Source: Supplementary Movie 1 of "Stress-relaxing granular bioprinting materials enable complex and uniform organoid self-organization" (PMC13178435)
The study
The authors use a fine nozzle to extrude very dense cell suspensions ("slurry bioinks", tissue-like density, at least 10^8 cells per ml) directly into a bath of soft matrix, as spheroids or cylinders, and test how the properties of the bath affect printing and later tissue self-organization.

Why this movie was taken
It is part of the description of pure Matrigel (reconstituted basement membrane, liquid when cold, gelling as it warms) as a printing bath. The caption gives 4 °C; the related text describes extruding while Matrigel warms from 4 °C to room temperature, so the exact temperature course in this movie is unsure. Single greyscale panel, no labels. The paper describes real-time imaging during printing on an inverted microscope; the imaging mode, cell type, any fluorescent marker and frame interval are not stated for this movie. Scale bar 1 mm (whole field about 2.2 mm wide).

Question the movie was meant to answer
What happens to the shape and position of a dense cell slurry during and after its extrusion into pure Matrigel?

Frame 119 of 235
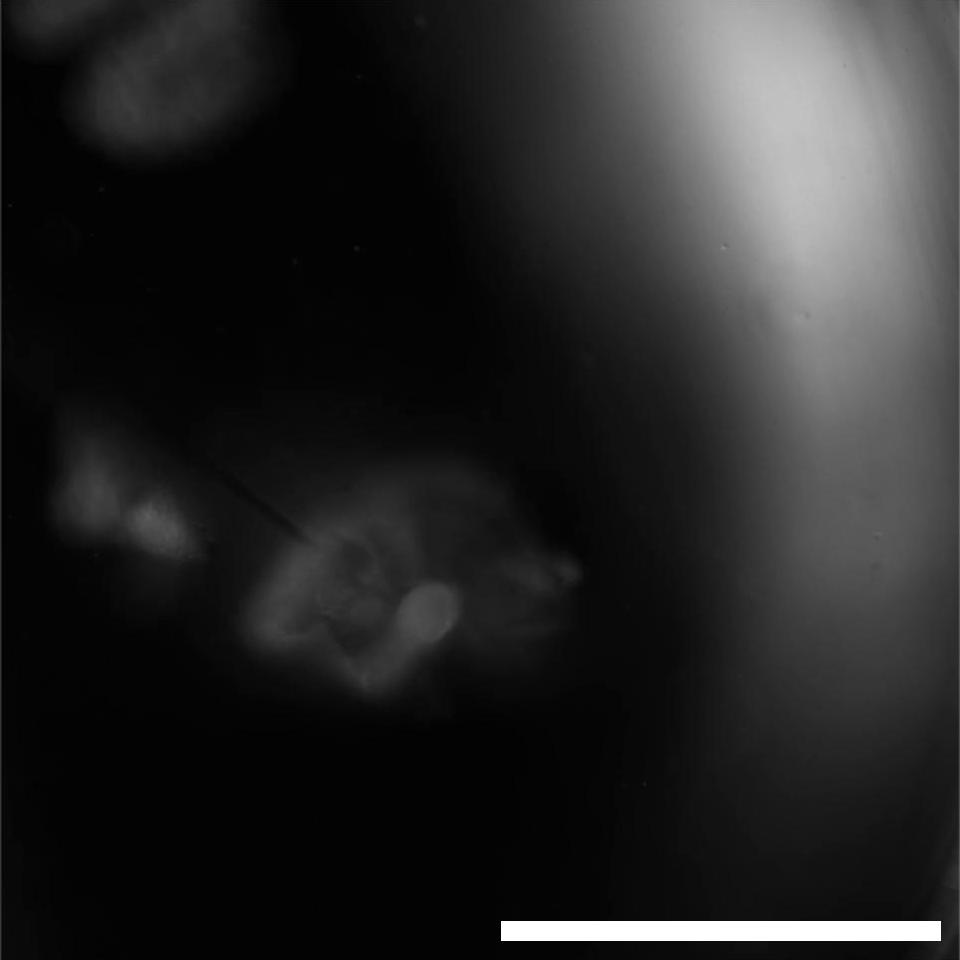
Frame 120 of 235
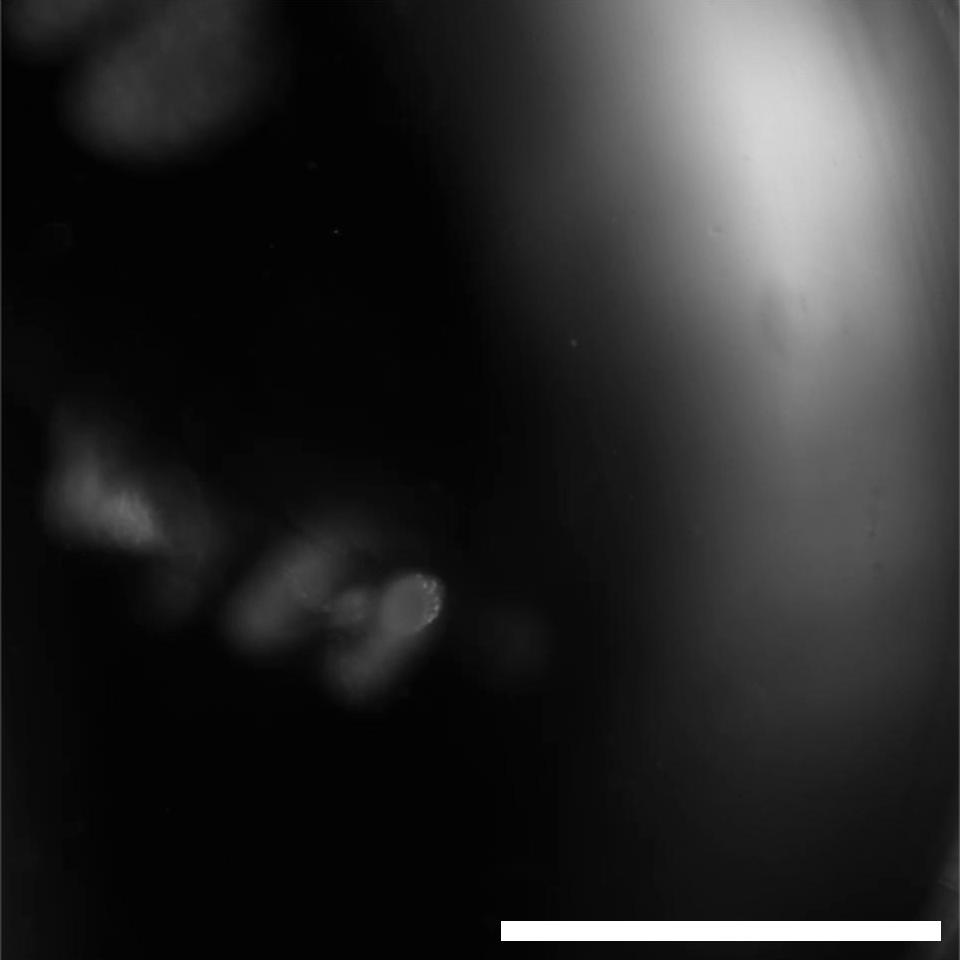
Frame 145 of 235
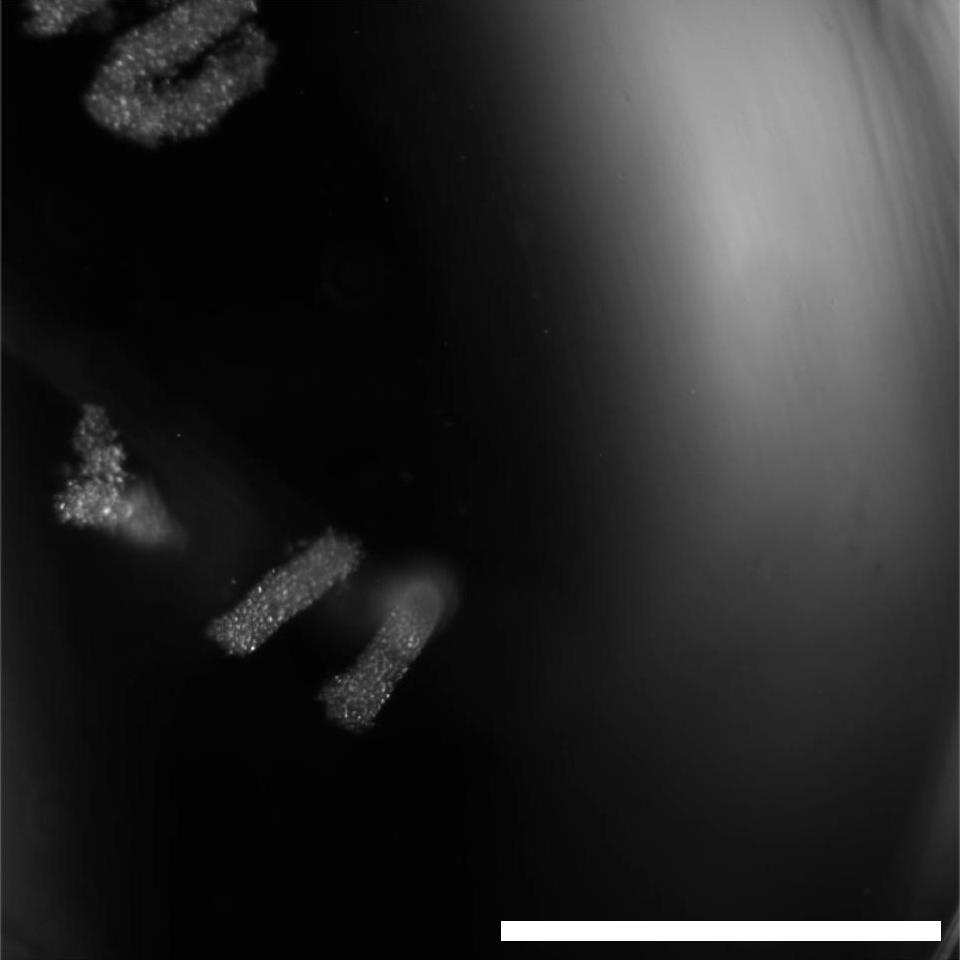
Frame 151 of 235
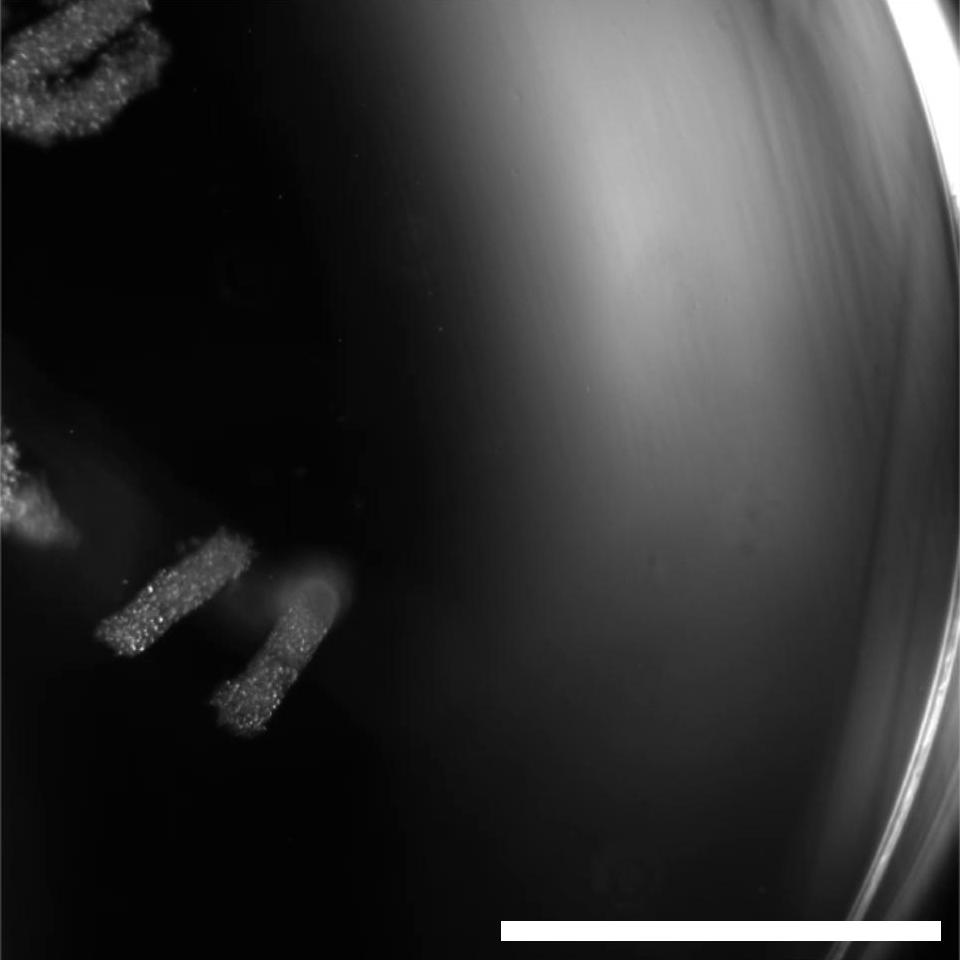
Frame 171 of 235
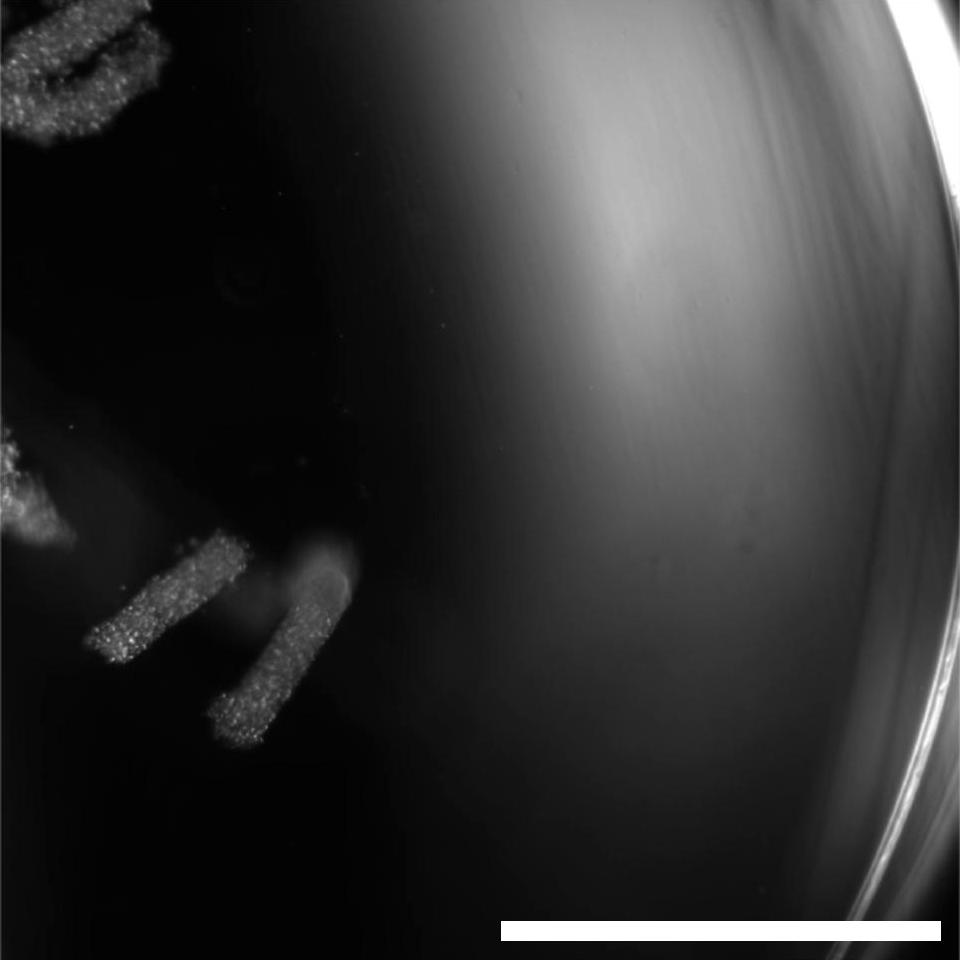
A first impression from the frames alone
The bend may be an elbow built in during printing, between slurry that slumped sideways and slurry left upright as the nozzle lifted. Seen: about 0.35 mm of strand lies to one side of the stationary nozzle at 101-107. After lift-off the head sits close to the former nozzle position. By 227 a further blurred portion extends from that same edge, giving about 0.7 mm projected length at unchanged width. Inference: with constant width, the extra length is unlikely to come from stretching, so slurry was probably also deposited as an upright column while the nozzle rose (about 107-119). The bend then marks the former nozzle mouth and records the print path, instead of being a later mechanical kink. The notes treated the bend mainly as a result of leaning. In a bath that does not hold shape, nozzle dwell and lift could dictate the final organoid geometry.

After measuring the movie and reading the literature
Nozzle lift may set a printed strand's elbow
In one strand of cell slurry printed into liquid Matrigel, the first part slid sideways under a still nozzle and a second part, perhaps left as the nozzle lifted, later toppled another way, leaving an elbow close to the old nozzle mouth.

This rests on 1 strand, the only one whose extrusion is filmed. The tests that would settle it, a z-stack just after lift and a record of nozzle height and piston, cannot be made from a single-plane movie.

A dense cell slurry in cold Matrigel has little to hold it up. While the nozzle stands still (frames 74-106) and the stage does not move, slurry leaves the mouth and slides to one side, reaching 0.34 mm from the mouth centre by 104. The nozzle's dark ring then defocuses and disappears. Just after lift-off the strand shows an inclined arm and a compact rimmed head about as wide and round as the mouth. I infer a steep column seen nearly end-on.

The column then falls. The lower tip stops by 165 and lower-arm texture is nearly still in 198-230, while the upper arm's projected length rises from 43 um at 145 to 352 um at 230. It lies along 80 degrees, against 53 for the lower arm, and the axes cross 20-55 um from the old mouth centre. The strand ends 0.76 mm long without thinning, so stretching is unlikely and about half was probably laid during the lift.

Several measurements go the other way. The head sat 70 um from the mouth after lift-off. The axis crossing moved away from the mouth late in the movie, with tip-to-elbow length growing from 349 to 427 um. A circle fit holds the head still as focus drops, but an ellipse fit moves it about 25 um and lengthens it to aspect 1.50 at 134. Lower-arm reach dips between 107 and 116. The older strand, also nearly end-on at first, fell as a straight rod, so only 1 of 2 toppling strands has an elbow.

The first reader is therefore right about the pixels, apart from 'unchanged width', and probably right that part of the strand was laid in the lift. The claim that the bend records the print path rather than a later kink is too strong: the upper arm swung down while the lower arm lay still, so the joint hinged. Printing may choose where the strand bends; toppling sets the angle.

The paper already gives the ingredients: filaments settle in liquid Matrigel (Fig. 1b), and lifting the printhead leaves a vertical tail (Fig. 3b,c). In its MAGIC-matrix movies the lifted end stays put. Their combination into a two-arm strand is a modest, single-case extension, testable by side-view imaging with varied dwell and lift.

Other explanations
1. Straight slanted strand that kinks only later, about 12%. For: bending at the joint is visible in 198-230; aspect 1.50 at 134. Against: compact rimmed head, aspect 1.13-1.31, with the arm at 117-128.
2. Strand continuously curved by slumping during dwell, the lift adding little, about 15%. For: the paper draws and shows curved settling filaments; inclination hides length, and the lower-arm length is uncertain (349-427 um). Against: it must hide 0.76 mm within 0.34 mm; no slurry is seen beyond the mouth at 102-106 except inside the ring.
3. Stretching after release, about 5%. For: tip and upper lower-arm move apart in 151-171. Against: width does not fall; texture is still in 198-230.
4. Stage, focus or splicing artefact, about 3%. Against: stage fixed in 44-145 and registered later; lower arm and older strand stay sharp and still while the upper arm moves. A lighting jump at 231 marks the next nozzle.

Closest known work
PMC13178435 (source, opened) is nearest: settling filaments in liquid Matrigel and vertical tails left by nozzle lift. Left as new: only that, in one strand, a dwell part and a probable lift part fall in different directions and meet in an elbow near the mouth.
PMC11216718 (opened by passage): structures sink fast in low-viscosity baths and corners deform; no toppling column.
PMC6680559 (opened by passage): ink height in a viscous liquid depends on viscosities, flow and nozzle speed; no lift elbow.
PMC13512198 (opened by passage): the passage returned was not relevant.
PMC8570565 (abstract only): extruder with retraction.
Brassard et al. 2021 (seen only in a reference list) could not be read and might show similar strands.

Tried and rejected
Stage drag as cause of the lower arm: rejected, no stage step in 74-106. Upper-arm azimuth before 198: not measurable. Masks at 232 and 235: inflated by the new nozzle's light; 235 used only for edge fits and lengths. Reach at 74-98 and the older strand's outline at 76-104: contaminated by nozzle glow. Shared sideways flow (both strands lie along similar azimuths): not resolved. Head position against focus: mixed, circle and ellipse fits differ. Speeds: no frame interval.

